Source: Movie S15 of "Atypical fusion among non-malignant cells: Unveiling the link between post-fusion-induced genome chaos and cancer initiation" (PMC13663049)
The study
The authors co-culture two populations of M13SV1 breast epithelial cells, one carrying H2B-GFP and one H2B-mCherry, select double-labelled hybrid clones that arose by spontaneous cell fusion, and follow the clones from early (4-6) to late (20-22) passages, examining DNA content, DNA damage, cell and nuclear shape, division and gene expression.

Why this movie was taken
It belongs to the live-imaging set used to trace the fates of single hybrid cells and their progeny. It appears to be an Incucyte overlay of phase contrast (grey) with H2B-GFP (green) and H2B-mCherry (orange/red), both marking chromatin; overlap looks yellow. For this assay cells were synchronised by double thymidine block, reseeded, and filmed after 6-8 h of release, with a 20x objective, every 15 min for up to 72 h. Single panel; no clock or scale bar is visible in the two frames seen. A black arrow marks cells in the first frame. Clone and passage are not stated.

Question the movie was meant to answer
What happens to the tracked hybrid cells and their descendants over the recording, including whether and how they divide?

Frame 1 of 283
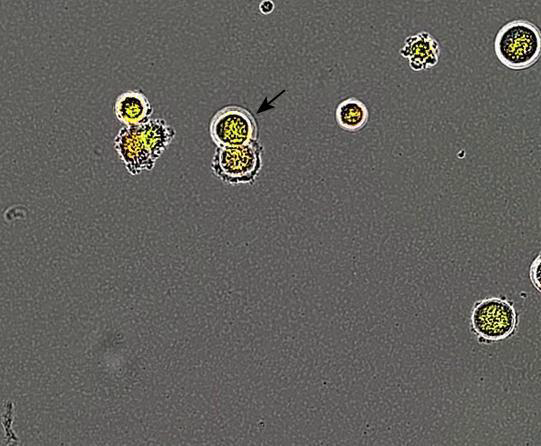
These are hybrid breast epithelial cells, each formed when an H2B-GFP cell spontaneously fused with an H2B-mCherry cell, so that one cell inherited two genomes' worth of chromosomes and probably extra centrosomes. Both histone tags sit in chromatin, and their overlap in nearly every cell here fits hybrid identity. An attached epithelial cell normally spreads, replicates its DNA, rounds up, aligns its chromosomes on a bipolar spindle and splits in two; surplus chromosomes and centrosomes can derail this through multipolar spindles, failed cytokinesis or death. Double thymidine holds cells near the G1/S boundary, so after 6-8 h of release many should be nearing mitosis, and the film asks whether and how they divide.

For now few cells are spread. Most are phase-bright spheres, and the arrow marks one of these, the upper cell of a touching pair. Its unmarked lower partner and several others have a ruffled or blebbed margin, probably early attachment, though blebbing can also mean stress or dying. Rounding alone cannot be read as mitosis, since reseeded cells are round anyway and the speckled H2B signal resolves no metaphase plate. Whether the pair are sisters or chance neighbours is unknown. Cell size varies widely, which may reflect differing DNA content.

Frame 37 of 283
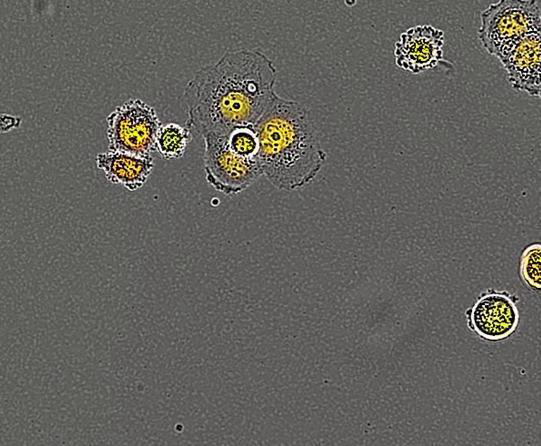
The hybrids can complete mitosis: both founders, the arrowed upper cell and its lower neighbour, divide in two. The upper cell furrows and blebs at about 0.75 h and is two round daughters by 1.5 h, which flatten together by 3 h and rebuild single nuclei with clear nucleoli, so its initial rounding was mitotic. A loose small cell had already drifted away toward the upper edge and is not one of the two. The daughters' nuclei soon differ: by 7.5 h one is about one and a half times the area of the other, which could reflect unequal segregation or simply faster spreading. An arrow at 3.5-4 h picks out the daughter with the larger nucleus.

The lower founder first attaches and spreads, then retracts and rounds at about 7.25 h. Cortical actomyosin tension probably drives this, making room for a spindle. She cleaves at 8 h, and by 9 h has given a flattened cell with a nucleus and a small round one, presumably a sister slower to re-adhere, though it could be failing.

The large cell near the upper edge also yields two spreading cells. These staggered divisions suggest imperfect synchrony or variable G2 length. No multipolar split is evident, but chromosome segregation is unresolved. Other cells remain round or blebbed.

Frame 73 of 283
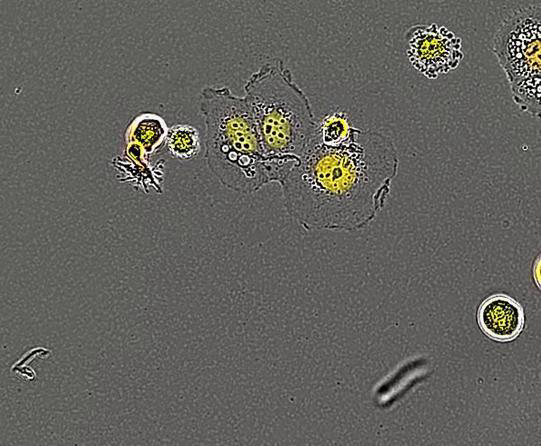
The two lineages now diverge: the lower founder's daughters are thriving, while one daughter of the upper founder is probably dying. The lower founder's slow sister flattened by 10.5 h, so it was not failing. Both sisters keep single nuclei with several nucleoli, which look larger by 18 h, consistent with interphase growth. A cleft and junction-like line suggest two separate cells, though complete abscission is unproven.

The upper founder's daughter with the smaller nucleus was still spread at 13 h, but by 13.5 h it had collapsed into a lobed body, which then rounded and shrank without dividing. Its bright, compact H2B suggests condensed chromatin, so apoptosis after a missegregated division is a plausible guess; failed mitosis is possible. Its sister stays well spread, with a larger nucleus.

In the neighbouring group, one hybrid has been round since about 12 h without dividing, perhaps mitotic arrest or detachment, and the cell beneath has shrivelled to spiky remnants, probably dying. The pair at the upper edge fills with vacuoles, a likely stress sign.

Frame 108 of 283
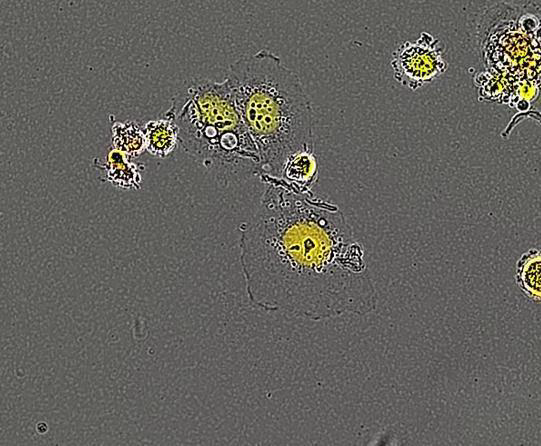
The surviving hybrids are in a long interphase while more of their neighbours die. The lower founder's daughters stay flat with intact nuclei and clear nucleoli about 18 h after division, and the upper founder's surviving daughter has gone about 25 h without re-entering mitosis. Her nucleus has nevertheless grown, to about 1.6 times its area at 7.5 h, with its H2B signal hardly diluted. Slow growth, a checkpoint arrest or DNA synthesis without mitosis could explain this, but it is too early to tell. She crawls away from the pair behind a broad lamella, so these are motile, separate cells. Her shrunken sister never re-spreads, supporting death. One of the pair holds vacuoles that become fewer and larger, probably by fusion.

The hybrid that had been round since 12 h blebs violently at 19.5 h, becomes angular by 21 h, rounds again by 25 h and shrivels by 26.75 h, with no division seen. Mitotic slippage followed by death is one guess. The pair at the upper edge swells with vacuoles until about 25 h, then collapses into clumps of bright H2B, so its stress was probably lethal.

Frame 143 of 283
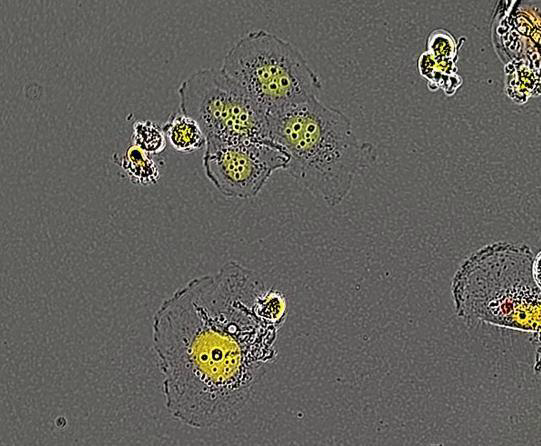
The lower founder's lineage completes a second round of division. The vacuole-bearing daughter rounds at about 27.5 h with compact central H2B, while her sister rounds at about 28.5 h, briefly trailing a thin tether. Both have cleaved by 29.25 h, so the founder has four granddaughters. Division in the same quarter hour, about 21 h after their birth, suggests a shared cycle length, confirms that the sisters were separate, and shows that the vacuoles were tolerated, though the vacuolated cell took longer to divide. The granddaughters re-spread into a contacting epithelial patch by 32.5-35.5 h. Each has one multi-nucleolated nucleus, but in one daughter of the vacuolated cell it is drawn out into an elongated, slightly waisted shape. Gross bipolar division works, but small missegregation would go unseen.

The upper founder's survivor remains undivided about 34 h after birth. She crawls with a broad lamella, her dead sister still attached. Her nucleus is nearly twice its area at 7.5 h and more than twice that of the granddaughters, which makes arrest or endoreplication plausible, though neither is shown.

A rounded neighbour stretches after 34.5 h and splits into H2B-containing lobes at 35.5 h. Blebbing and its long rounded state favour apoptotic fragmentation, although a failing multipolar division would look alike.

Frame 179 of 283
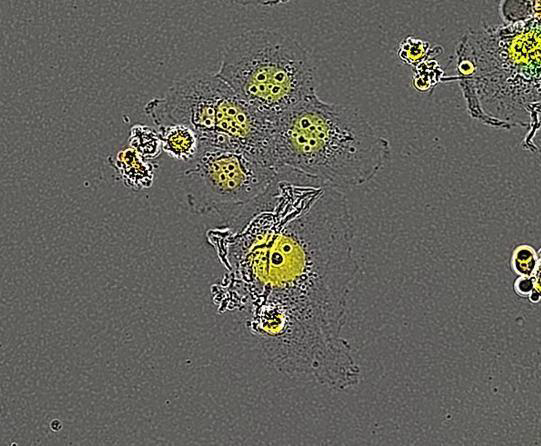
The two founder lineages now meet without dividing, but one granddaughter's nucleus is coming apart in interphase. The four granddaughters, about 15 h old at 44.5 h, keep prominent nucleoli and remain one patch as their thin lamellae shift and overlap. In one daughter of the vacuolated cell, the elongated nucleus narrows near one end, and by about 43 h a dark cleft separates a small lobe with two nucleoli from the larger remainder. She never rounded, so this looks like nuclear lobing or amitotic budding that leaves her apparently binucleate, although a thin bridge could remain.

The upper founder's giant survivor has not divided for about 43 h, twice the other lineage's cycle. Her nucleus keeps growing, to well over twice its area at 7.5 h. She swings her leading lamella toward the patch and reaches its margin by about 40-43 h, forming and flattening large folds, probably actin-driven ruffles, so she is alive and motile. Arrest or endoreplication stays open. Her dead sister stays stuck to her without visible clearance.

The rounded neighbour's pieces shrivel together, so whatever split it did not give lasting daughters. Another hybrid crawls past, dragging an H2B-GFP-rich clump, probably debris. A separate H2B-mCherry-only body beside her nucleus may be engulfed chromatin, since acidic lysosomes quench GFP more than mCherry; a micronucleus is possible.

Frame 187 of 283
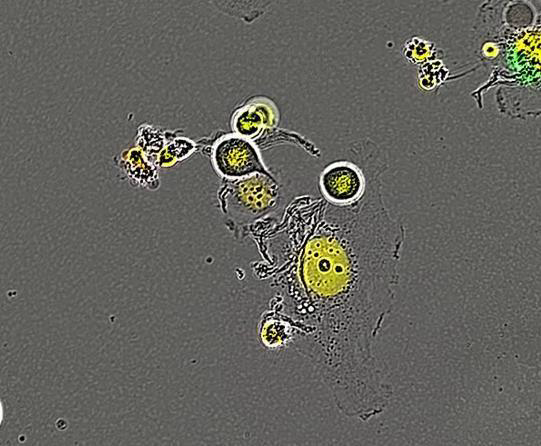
The lower founder's granddaughters are entering a third round of mitosis, about 16-17 h after birth and somewhat sooner than the roughly 20 h before. One becomes granular and loses its clear nucleoli by 45.25 h, probably as chromatin condenses and nucleoli disassemble, then rounds within 15 min. A second rounds by 45.75 h. These two are sisters, daughters of the vacuole-free cell, and share an H2B-GFP-richer balance, so inherited cycle timing is plausible. A third, the cell whose nucleus had split into a large and a small part, draws in her margins and rounds by about 46.5 h, her chromatin condensing as one mass. By 46.5 h the first shows two adjoining bodies with separate H2B masses, consistent with late anaphase or cytokinesis about an hour after rounding, though a stacked abnormal division cannot be excluded.

Rounding cells leave tethers and strands, probably remnants of adhesions and neighbour contacts. The fourth granddaughter keeps her nucleoli while her margin retracts, so she may follow.

The giant survivor remains in interphase about 45 h after birth. Crowded, dividing neighbours do not draw her into mitosis, which strengthens the case for arrest or endoreplication.

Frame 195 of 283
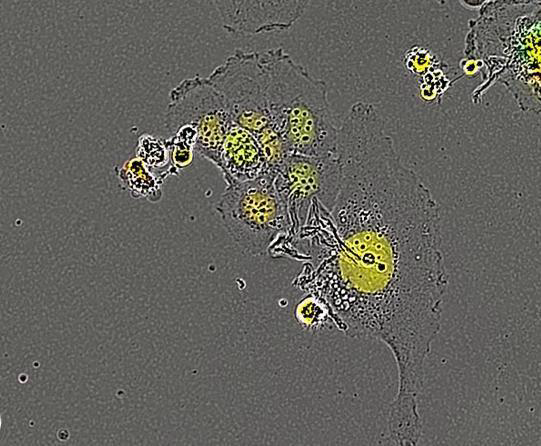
The lower founder's third round of mitosis gives unequal outcomes. The second granddaughter to round divides cleanly: two equal daughters appear at 46.75 h, about an hour after rounding, and have flattened with nucleolated nuclei by 47.25 h.

The third, larger cell splits at about 47.5 h, and three similar nuclei emerge around it. All three carry the H2B-mCherry-richer balance of her family rather than the H2B-GFP-richer balance of the neighbour lying over her, which favours a tripolar division. She had entered mitosis with her nucleus in two parts; surplus centrosomes probably set up the extra pole, scattering chromosomes unevenly. The study's companion movies are captioned with tripolar divisions of binucleate and multinucleate hybrids too.

The first cell to round keeps two adjoining bodies until about 47.25 h, then spreads by 48.5 h as one rounded mass of coarse H2B-GFP-rich chromatin. Either its furrow regressed, leaving the chromatin of both halves in one cell, or two daughters lie stacked; one nucleus and two overlapping nuclei cannot yet be told apart.

The fourth granddaughter re-spreads with nucleoli intact, so her retraction did not lead to mitosis. The giant survivor, still undivided, extends a lamella alongside the patch, draws her rear into a tail and accumulates vacuoles beside her nucleus.

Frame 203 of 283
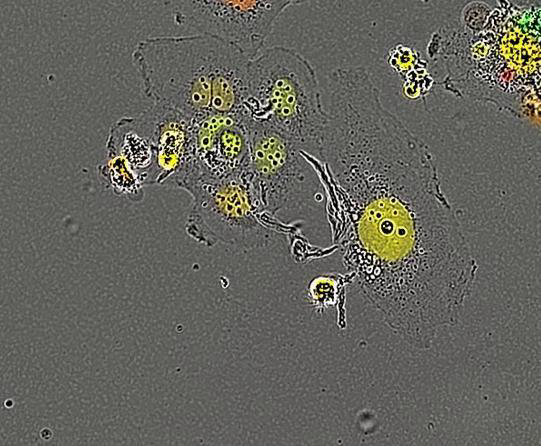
The lower founder's third mitosis is resolving into cells with abnormal nuclear content. From about 49.25 h the H2B-GFP-rich chromatin of the first granddaughter to round separates into two overlapping nuclei, one broad with clear nucleoli, the other smaller, brighter and more compact. This argues against slippage and favours divided chromatin, probably unequally segregated, as expected if the furrow seen two hours earlier failed to hold; whether one cell or two holds it is unclear.

Two of the three H2B-mCherry-richer nuclei now lie flat against each other within what looks like one cytoplasm, with no obvious cell border beyond the line between them. A tripolar spindle with incomplete cytokinesis would leave such a binucleate cell. The third nucleus is now overlain by a bright dead body, so engulfment, simple overlap or its own condensation cannot be distinguished.

The giant survivor thins her tail and frees it by 50.25 h, consistent with contraction and adhesion release at the rear. She remains motile and undivided about 49 h after birth.

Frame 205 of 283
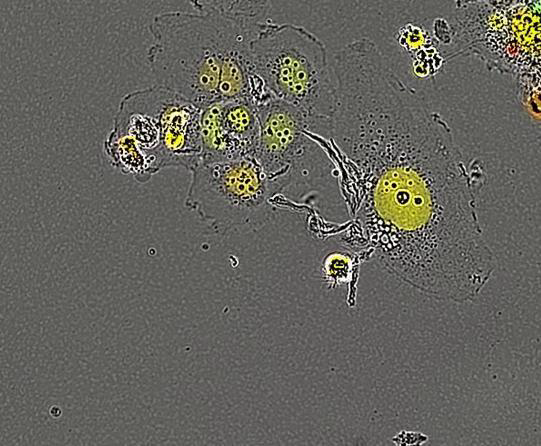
Little changes in half an hour, but the first granddaughter's divided chromatin becomes clearer. Her two H2B-GFP-rich nuclei overlap less and by 51 h lie largely side by side. Both contain rounded, nucleolus-like gaps in the H2B signal, so the compact one is probably a reformed interphase nucleus rather than dying chromatin. A rounded outline now seems to enclose both, which favours one binucleate cell after failed cytokinesis, although two stacked cells or one cell inside another would look similar. The curved shape of the broader nucleus may simply reflect crowding. The H2B-mCherry-richer pair stays pressed together without an obvious cell border, supporting a second stable binucleate state.

The giant survivor is still undivided. Her lower edge changes from a tapered end to a broad, rounded margin, probably by retraction and sideways spreading, while the vacuoles beside her unchanged nucleus become more distinct. Such vacuoles did not prevent an earlier hybrid from dividing, so they alone do not predict death.

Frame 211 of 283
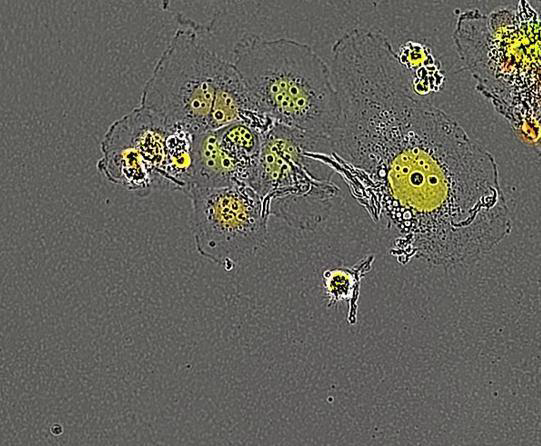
The patch and the giant survivor partly come apart while both keep remodelling their edges. By 51.75 h the lower strand between them has detached at the giant's side. Within 15 min it lies folded against the neighbouring H2B-GFP-richer daughter, and by 52.25 h a thin lamella from the patch spreads beneath it into the gap. Strand recoil and rearward actin flow carrying attached material probably both contribute. The upper strand persists.

The giant retracts her tapered tail and broadens on the side away from the patch. A drifting fragment reaches that margin and by 52.5 h lies inside it, so her surface has probably captured it; uptake is not shown. Her nucleus stays intact, and she is undivided about 51 h after birth.

Dead bodies shift beside the formerly hidden third nucleus, exposing speckled H2B within a cell whose lamella is still spread. This favours overlap or engulfment over that cell's own death. Both apparent binucleate states persist, so they are not brief stages of separation.

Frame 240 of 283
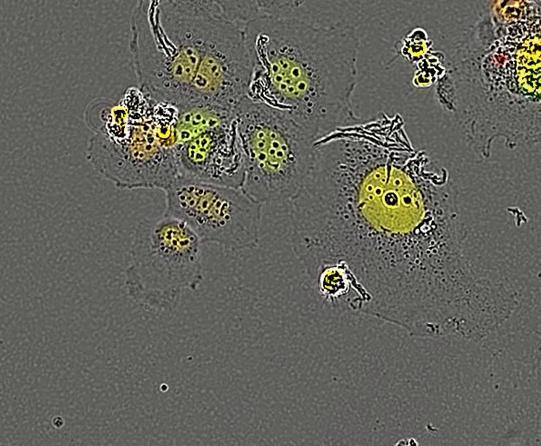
The lower founder's lineage divides again. The H2B-mCherry-richer cell at the patch's lower edge, probably the delayed fourth granddaughter, is round by 53.75 h, still round at 55 h, and cleaving with blebbing by 56 h. Two daughters have flattened by 59.75 h with separate nucleolated nuclei, so her earlier retraction delayed rather than ended cycling. Mitosis lasted at least 1.25 h. One daughter nucleus is smaller and more compact, which could reflect slower spreading or unequal segregation.

The H2B-mCherry-richer binucleate cell persists undivided. The first granddaughter's compact nucleus changes position around its partner, compatible with nuclear rotation in shared cytoplasm or one cell inside another. The cell beneath the dead bodies keeps her nucleus and lamella, so she is alive.

The giant's dead sister, tethered to her margin since birth, is left behind on the substrate by about 53.5 h as the connecting strand parts and the giant moves off. The giant then turns back, and her vacuoles first become fewer and larger, probably by fusion, then diminish, suggesting tolerable stress. She remains in interphase about 58 h after birth, and her nucleus has more than tripled in area since 7.5 h.

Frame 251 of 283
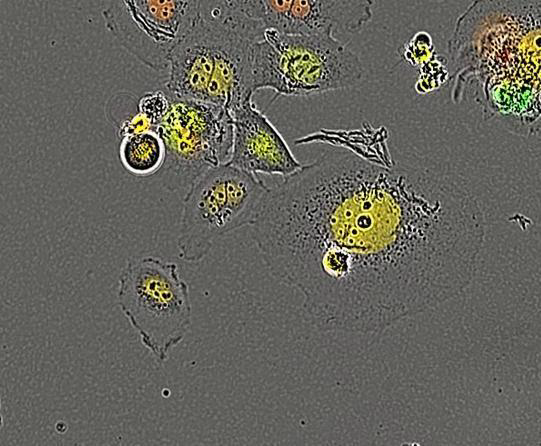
The lower founder's lineage is starting another wave of mitosis. The two H2B-GFP-richer sisters keep clear nucleoli until 62 h, but within 30 min their chromatin turns granular and their margins retract, as expected in prophase. This near-simultaneous entry, about 15.5 h after birth, again suggests inherited cycle timing. The cell beneath the dead bodies retracts by 61.5 h and is a smooth sphere with central H2B by 62 h. This is probably mitotic rounding, although early death is possible. The first granddaughter's two nuclei become a coarse, speckled mass by 62.5 h; she may be condensing chromatin, but overlying debris obscures her.

The H2B-mCherry-richer binucleate cell stays in interphase. Of the fourth granddaughter's daughters, one crawls away by 61 h, while the other briefly contracts and re-spreads, her nucleus now crossed by a dark cleft. That is a second case of interphase nuclear lobing in this family.

New cells with much stronger H2B-mCherry than any patch cell appear at the upper edge of the field, so outsiders are approaching.

The giant remains undivided about 61 h after birth. Her nucleus moves up against her dead sister, so the two again lie side by side; the corpse may be carried on her surface, and uptake is not shown.

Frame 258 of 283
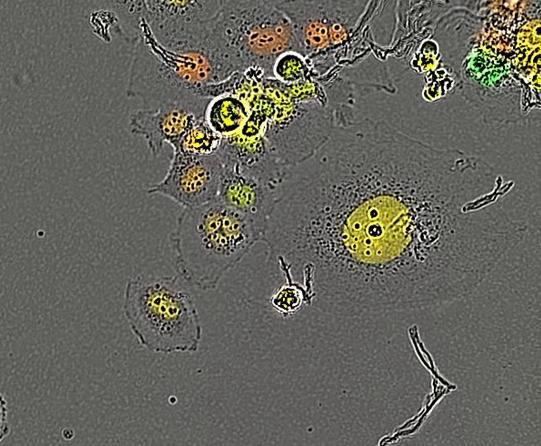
The lower founder's lineage completes a burst of divisions, and all three clear mitoses are bipolar. The sphere beneath the dead bodies was mitotic, not dying: she elongates with separated H2B at 63 h and gives two spreading, nucleolated daughters by 64.25 h. Of the H2B-GFP-richer sisters, one is cleaved by 63.5 h and the other by 63.75 h, supporting inherited timing.

The first granddaughter behaves differently. Her two nuclei enter one rounded outline by 63 h, favouring a shared cytoplasm, then she separates unequally into one large and at least one small body by 63.5-63.75 h. The large body is still round with coarse H2B at 64.25 h. Surplus centrosomes from failed cytokinesis could drive such a multipolar split, though overlapping neighbours prevent a sure count.

The H2B-mCherry-richer binucleate cell keeps her nucleoli until neighbours cover her. Strongly H2B-mCherry-rich cells crawl in from outside the field and reach the patch. They are immigrants, not progeny of either founder: their reporter balance was absent from the patch and they arrive already in interphase.

The giant remains undivided, about 63 h after birth. Her dead sister jumps away from the nucleus within 15 min, so the corpse is only loosely attached to her surface.

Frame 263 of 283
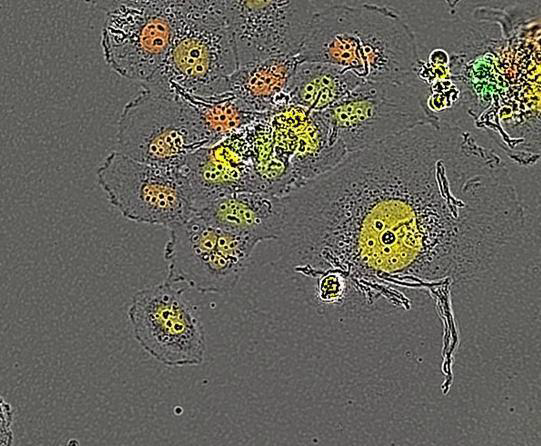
The lower founder's latest progeny are leaving mitosis and rebuilding an epithelial patch, now together with cells from outside. The last round H2B-GFP-richer daughter flattens between 64.5 and 64.75 h, leaving two nucleolated nuclei side by side. Recently divided cells at the outer edge replace narrow, retracted margins with broad lamellae by 65 h, consistent with restored adhesion and actin-driven spreading. Several H2B-mCherry-rich immigrants spread along the patch's upper side, and a cell of more balanced reporter mix follows them in from the edge.

The first granddaughter's large round body loses its spherical outline by 64.5 h, as several smaller compact masses appear among the debris. By 65.5 h at least two H2B-GFP-rich nuclei with nucleolus-like gaps show at the clump's lower edge. They are probably her progeny after mitotic exit, but overlap hides their number and whether all survive.

The giant remains undivided about 64 h after birth, her nucleus intact. Strands at two margins shift toward it, one folding along her lower side by 65.5 h. Rearward actin flow may carry them on her surface, though loose strands also drift. Her dead sister now lies beside these strands, off the nucleus.

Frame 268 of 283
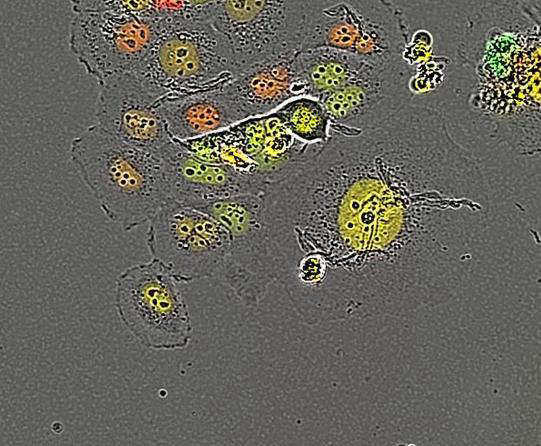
One H2B-GFP-rich cell at the end of the debris-covered clump is probably entering mitosis. Her nucleus shows clear nucleolus-like gaps at 65.75-66 h, while the lamella around it is still thin. The margin pulls in to an angular corner by 66.25 h; by 66.5 h the nucleus is one large granular mass without clear nucleoli, and by 66.75 h the cell body thickens and closes around coarsely speckled chromatin, leaving a retraction fibre behind. Loss of nucleoli together with rounding is what chromatin condensation and mitotic cortical tension would produce, as in the earlier divisions here. Early death is the alternative, since chromatin also condenses in dying cells, but no fragmentation or blebbing shows. If she is in mitosis she is unlikely to be a daughter born only hours ago, and a cell hidden in the clump since the last round fits better. Overlap leaves her identity open.

The surrounding daughters and immigrants remain spread, in interphase. The giant is still undivided about 65 h after birth; her long lower strand swings up within 15 min and joins the upper one beside her nucleus, which suggests a loosely attached strand.

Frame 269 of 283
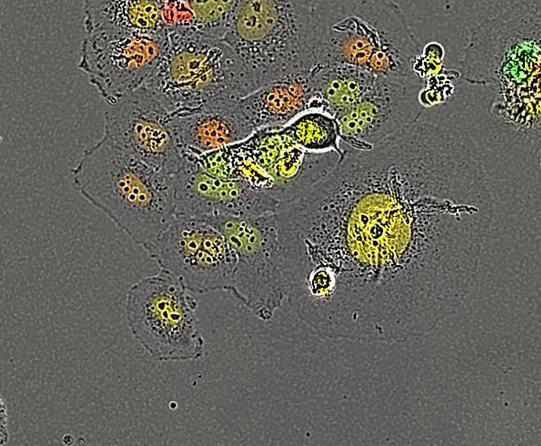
The contracting H2B-GFP-rich cell keeps rounding at 67 h, as a cell entering mitosis would. Her angular end becomes a smoother dome and a new thin retraction fibre remains below it, as expected when cortical tension exceeds adhesion. Her chromatin is one coarse, speckled mass without clear nucleoli; no metaphase plate or separated chromatin appears yet, and no fragmentation or blebbing supports death. Nearby nuclei in the same elongated clump keep their nucleoli. Because nuclei sharing cytoplasm usually enter mitosis together, she is probably a separate cell lying against them rather than one end of a large multinucleate cell.

The spread daughters remain in interphase and keep moving. At the patch's outer edge, a lamella fills the notch between neighbours within 15 min, leaving a straighter margin that probably reflects actin-driven spreading and tension. The giant's nucleus is intact and she remains undivided, while the strand lying along her lower side becomes less distinct.

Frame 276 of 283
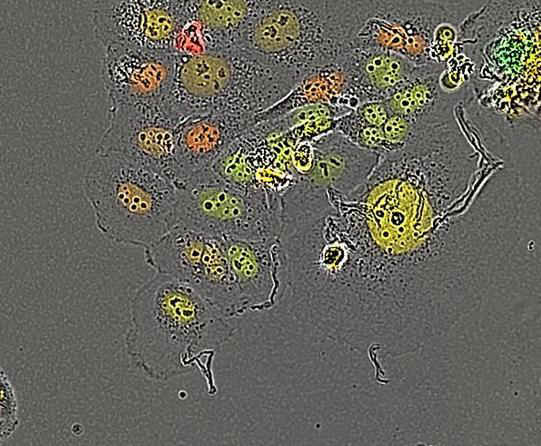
The rounded H2B-GFP-rich cell completes an abnormal mitosis. She is a smooth ovoid with coarse central H2B at 67.5 h, then pinches unequally into a large and a small body by 67.75-68 h. The large body flattens by 68.5 h around about three small nucleolated nuclei, while the smaller part re-spreads with its own elongated nucleus. A multipolar spindle with incomplete cytokinesis probably scattered chromosomes and left several nuclei in one cytoplasm. Fragmented nuclear reassembly after faulty segregation is an alternative, as no spindle is visible.

Her parentage is unsettled. The H2B-mCherry-richer binucleate cell lay at this end of the clump and, at about 19 h old, was due to divide. The three new nuclei, however, carry the H2B-GFP-richer balance of the first two granddaughters' families, so a delayed cell from those families, hidden in the clump, is equally possible.

The cell that had crawled from the patch's lower edge spreads back into contact with it by 68.75 h. The giant remains undivided about 67 h after birth, her nucleus intact. Her strands swing outward within 15 min, supporting loose attachment over actin-driven gathering.

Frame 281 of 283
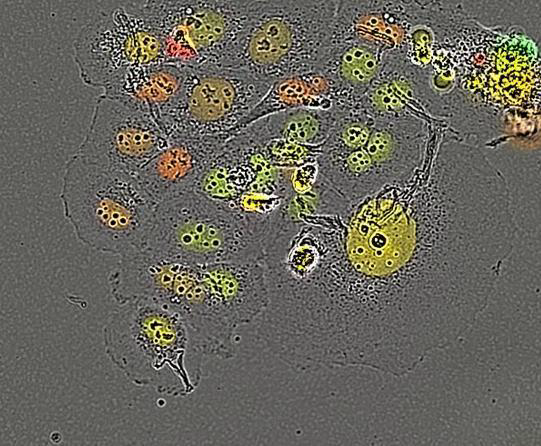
The lower founder's progeny stay in interphase to 70 h, and the abnormal division now looks stable in the short term. The three small H2B-GFP-rich nuclei remain clustered, each with clear nucleoli, while the lamella around them flattens. With no cell borders visible between them, one trinucleate cell remains likeliest, able to exit mitosis and re-adhere despite faulty segregation. Inside the debris-covered clump, nuclei become easier to distinguish as the overlapping cells spread apart. One nucleus narrows and slips between a dead body and the giant's strand, probably deformed by crowding. The patch's upper side is now made largely of immigrant cells, mostly H2B-mCherry-rich, so its cell count no longer measures the founder's output.

The thick fold at the patch's edge facing the giant vanishes between 69.25 and 69.75 h, leaving a thin margin, consistent with a ruffle flattening or a loose strand being lost.

The giant extends a broad, thin lamella away from the patch and remains undivided about 68 h after birth, her large nucleus intact. Sustained spreading and motility argue against imminent death and favour arrest or endoreplication, though DNA synthesis is not shown. Her strands swing back over the cell, again fitting loose attachment.

